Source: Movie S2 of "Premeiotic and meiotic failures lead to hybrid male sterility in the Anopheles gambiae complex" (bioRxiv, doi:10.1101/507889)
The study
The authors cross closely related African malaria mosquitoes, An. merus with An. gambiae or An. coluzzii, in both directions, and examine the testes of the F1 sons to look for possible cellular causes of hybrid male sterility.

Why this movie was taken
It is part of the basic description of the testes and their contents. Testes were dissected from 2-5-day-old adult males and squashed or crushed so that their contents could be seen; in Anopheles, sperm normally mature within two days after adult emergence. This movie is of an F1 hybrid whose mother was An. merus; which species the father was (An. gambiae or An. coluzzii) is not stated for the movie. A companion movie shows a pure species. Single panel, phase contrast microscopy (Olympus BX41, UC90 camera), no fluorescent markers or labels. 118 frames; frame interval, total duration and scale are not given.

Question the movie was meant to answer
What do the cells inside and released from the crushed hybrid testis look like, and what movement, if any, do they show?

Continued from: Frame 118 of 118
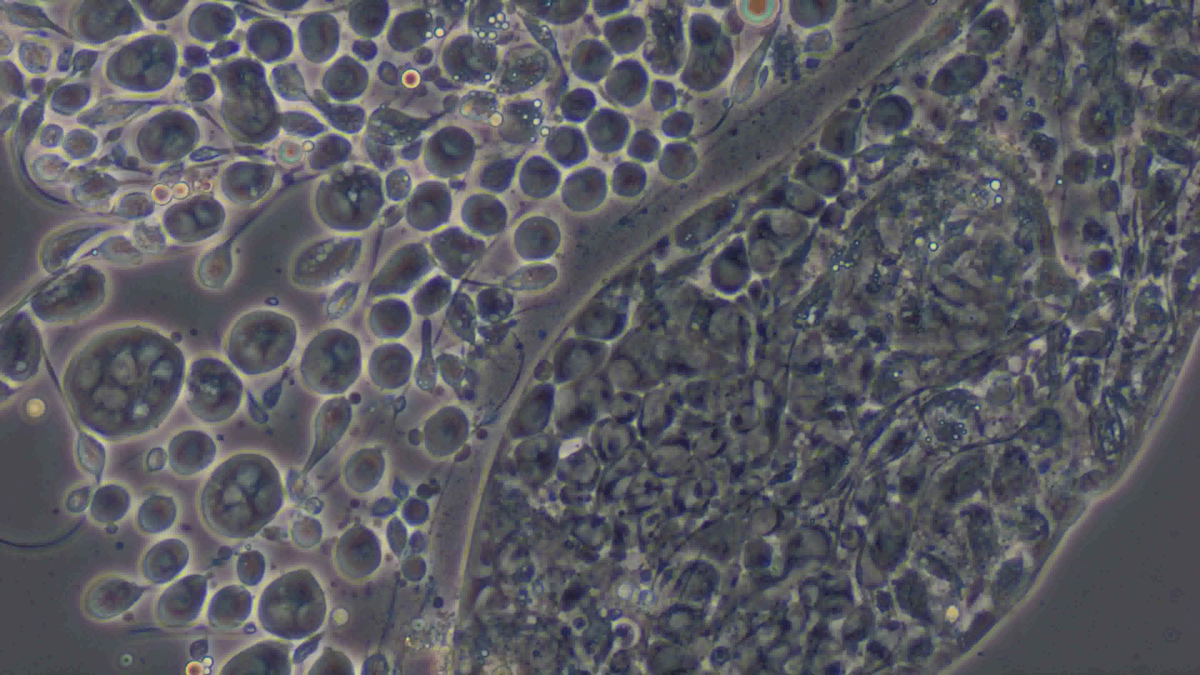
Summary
In a fertile *Anopheles* testis, germ cells mature in synchronous cysts: spermatocytes pass through meiosis, then spermatids compact their nuclei and build flagella. This hybrid germline starts that last step. From frame 1, teardrop spermatids with tails, a few of them tailed at both ends, lie among round cells of uneven size and large cells holding several pale bodies; tailed cells are also packed inside the sheath. No dense crowd of slender sperm appears. Through frame 118 no tail beats and no sperm swims out. What moves seems to be moved: mobile particles in the channel beside the sheath drift one way throughout, carried by slow flow. A thin filament there bows outward and back twice (frames 1-16 and about 25-51), rests until about frame 111, then bows again as a drifting particle reaches it, with no travelling bend. A spermatid at the edge of the loose cells rolls (about frames 47-51), a large teardrop spermatid shifts (about 40-75), and an oval granular cell slides toward the open gap (mainly 66-83). Time is known only by frame number.

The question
The movie answers this for the region in view. The contents are round cells of mixed size, probably spermatocytes and early spermatids; broad-bodied spermatids with one or two tails; large cells with several pale bodies; and few sperm-like filaments. Frames 1 to 118 show no clear active motility inside or outside the sheath. The companion pure-species movie is very different: bundles of long, thread-like sperm fill the open fluid and change their arrangement within a few frames. The hybrid therefore lacks, in this region, what a comparable preparation readily shows. In hybrids of *An. gambiae* females and *An. arabiensis* males, testes likewise held mostly large round cells and some partly tailed sperm, none motile [PMC11603187]. The movie cannot show whether mature sperm exist elsewhere, whether the filament is a flagellum, or where development fails; frame interval and DNA content are missing.

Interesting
1. A few spermatids taper into a tail at both ends. A normal spermatid grows one flagellum from one pole, so extra centrioles from a failed division or lost polarity could explain them; a cell stretched by crushing could look similar. Confidence in the shape is moderate to high, in the cause low. Centriole and axoneme staining with tail counts per cell would test it.

2. Several large cells hold two or four pale bodies, and the largest at least six. Even numbers would fit nuclei left together by failed cytokinesis, but intact cysts or vacuolated dying cells are possible. Confidence in the count is moderate, in the cause low. DNA, membrane and cell-death stains would separate them. If divisions failed, the broad tailed spermatids may carry extra chromosomes, which DNA-content measurement and chromosome-specific FISH would show.

3. The filament's swings are slow and irregular, and the last begins when a particle reaches it. Passive flexing in slow flow is therefore more likely than dynein-driven bending, although it lay still for some 60 frames while flow continued. Confidence in the pattern is high, in the cause moderate. Faster recording in a sealed, flow-free chamber, with ATP added to permeabilised cells, would test whether it can beat.

